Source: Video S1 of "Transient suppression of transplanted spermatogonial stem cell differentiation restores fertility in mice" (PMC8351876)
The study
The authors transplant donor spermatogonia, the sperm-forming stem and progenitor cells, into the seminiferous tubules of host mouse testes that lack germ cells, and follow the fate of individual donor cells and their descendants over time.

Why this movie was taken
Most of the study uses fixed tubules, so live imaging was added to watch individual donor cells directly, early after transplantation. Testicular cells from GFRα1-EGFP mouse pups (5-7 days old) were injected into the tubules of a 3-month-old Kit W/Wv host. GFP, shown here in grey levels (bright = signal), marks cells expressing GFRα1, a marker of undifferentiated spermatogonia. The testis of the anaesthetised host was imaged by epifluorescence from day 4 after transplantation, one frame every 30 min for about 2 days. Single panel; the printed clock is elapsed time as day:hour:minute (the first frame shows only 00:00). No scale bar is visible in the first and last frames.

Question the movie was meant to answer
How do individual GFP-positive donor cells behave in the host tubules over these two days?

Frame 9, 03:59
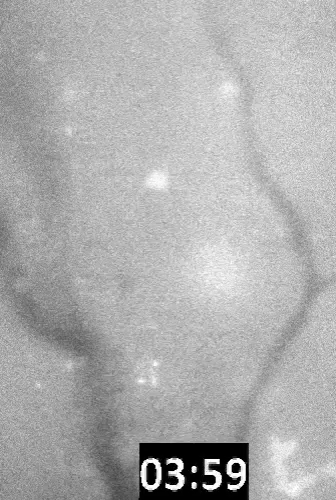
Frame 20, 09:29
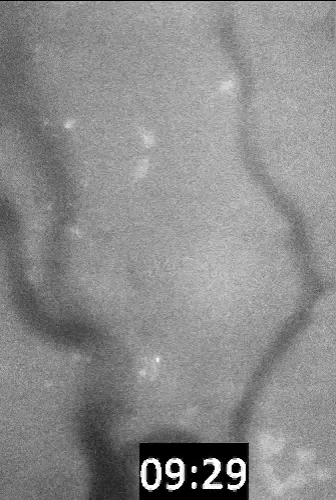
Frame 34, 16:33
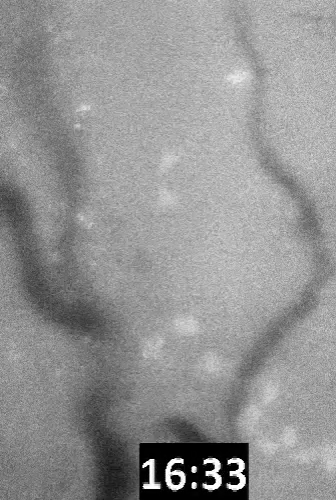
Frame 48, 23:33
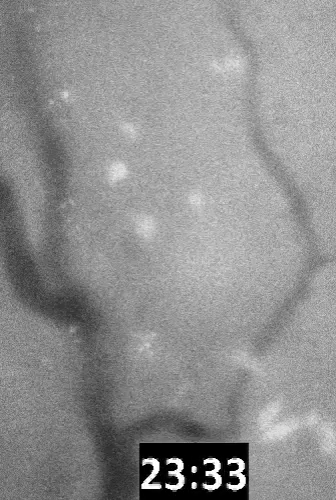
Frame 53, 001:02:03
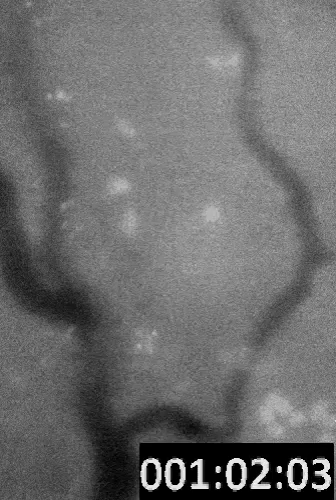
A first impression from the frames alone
Donor cells appear as diffuse signal, sharpen, and start migrating: possible live arrival at the basal layer. Frames show diffuse signal beside the granules from about 13:03 resolving into two cells by 16:03, and another diffuse signal near the near vessel from 19:33 sharpening by about 22:33. Nearby granules remain recognisable throughout. Established knowledge: donor cells are put into the lumen and must pass between Sertoli cells to reach the basement membrane. Inference: these could be homing events caught live at days 4-5, with motility beginning soon after arrival. Lateral entry from a deeper part of the curved wall or a focus shift could look similar.

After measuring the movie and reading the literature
Donor cells sharpen from blur, then crawl
In one tubule of a live mouse testis, two blurred glows sharpened over a few hours into three crawling transplanted cells while nearby objects stayed sharp, which fits cells rising towards the tubule wall, but depth was never measured.

The test that would decide this, depth against a labelled membrane and Sertoli junctions, cannot be run on these single-plane movies. Barrier crossing is shown in 0 of 2 events.

Transplanted spermatogonia are injected into the tubule lumen and must pass between Sertoli cells to the basement membrane. The reader proposed that two blurred signals are such arrivals.

The observation holds in 2 of 2 events (three cells, one tubule). Beside the granules nothing discrete is present at frames 20-26; a haze at 27-28 condenses to one patch at 29-30 and is two cells by 34. Near the left vessel a haze above background by frame 37 (7.2 against about 1 +/- 1.4) narrows from about 10 to 6.8 px by frame 46 as its peak rises from 24 to 61. A neighbouring cell and the granules keep their width.

Was it focus? The movie contains a positive control: between frames 56 and 57 cells on the left blur in one step, together. The two events are gradual and local, so a field-wide shift is unlikely.

The interpretation is only partly supported. The pair emerges nearer mid-tubule, where crawling along a curved wall changes depth little, so I give live settling about 50%; against it, its summed signal is noisy and rises. The single cell starts near the flank and sharpens as it crawls inwards. When it returns to the same distance from the vessel it is equally blurred (frames 44 and 58-60). Lateral crawling (45%) therefore leads over settling (30%).

There is no repeat: Video S2 is the same recording, S1 frame k matching S2 frame k+89 with correlation 0.82-0.86 at k = 20, 29 and 40, and sampled frames of S3 show no clear case. S1 begins 46 h into S2, though both captions say day 4. If S2 began on day 4, the events fall at about day 6.5. Fixed sections show settling rising from 22% at day 4 to 78% at day 6, in busulfan-treated hosts, so the timing fits.

The paper draws these tracks in Fig 3A, apparently starting where the cells emerge, and measures settling in sections, but does not describe arrival in the movies. Hara et al. filmed cells already basal. What is left as new is one or two possible live examples of a known process, plus two points worth checking: Video S1's start time, and the first blue branch scored as division.

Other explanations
1. Lateral entry along the curved wall: B 20%, C 45%. For C: first appears 37 px (about 29 um) from the left vessel and sharpens by 62 px (about 49 um); on return to the same distance at frames 58-60 it is equally blurred. Against: at frame 69 it is sharp (7.0 px) at x = 102; the later blur began with a regional focus step. For B: emergence is nearer mid-tubule, against.
2. Focus or tissue tilt: about 12% each. It happens in this movie: between frames 56 and 57 C's peak drops from 55 to 30 in one step and a second left-hand cell blurs with it, while the right-hand cell stays sharp. Against at frames 27-46: gradual, limited to one object, near neighbours unchanged.
3. GFP rising in a cell already at the wall: B 12%, C 8%. For B: summed signal rises. Against for C: it narrows as its peak rises, with flux not rising from frame 42 to 46.
4. Division as the whole story: about 3%. One patch becomes two cells in B, so division or separation of a pair accompanies the event, but it does not explain the early haze, nor C.
5. Host autofluorescence: under 5%. The objects have cell size, crawl for hours and match tracks in Fig 3A.

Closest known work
Nearest: the source itself, PMC8351876 (opened: passages, Fig 3, Fig S1). Same cells and tracks; settling measured in fixed sections. Left as new: two possible live examples, not described there as arrival.
PMC4010676, Hara et al. 2014 (opened, passages): live imaging of GFRa1-EGFP cells migrating 20-150 um a day, dividing incompletely and fragmenting in the basal compartment; cells already basal.
PMC8282430 (opened, passages): states that transplanted SSCs cross the blood-testis barrier to the niche; no live imaging in the passages found.
PMC11096438 (abstract only): pre-treatment that disturbs barrier claudins raises colonisation 4.6-fold.
PMC6099147 (abstract only): homing of human SSCs in organ culture.
Searches 23, 24, 25, 29, 35, 38 found no live record of arrival; they cover titles and abstracts of open papers only.

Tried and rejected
Whole-frame phase correlation was not used for the measurements; I aligned on the granule cluster. Automatic tracking of A1 lost the cell; reseeded by hand, still contaminated by C. Gaussian fits of C at frames 36-39 were unstable or hit limits, so only aperture signal is used there. Whole-box sums are unusable after frame 34 (negative). Flux constancy, my first argument for depth change in C, holds only with r = 18 and from frame 42, so it is not used as proof. The large fixed glow near (225, 280) fades from 29 to about 12 grey levels over frames 3-27 and stays in place, giving no evidence that it is the source of the cells. A near full-frame match of S1 to S2 failed because S1 extends beyond S2's field; a smaller template worked.

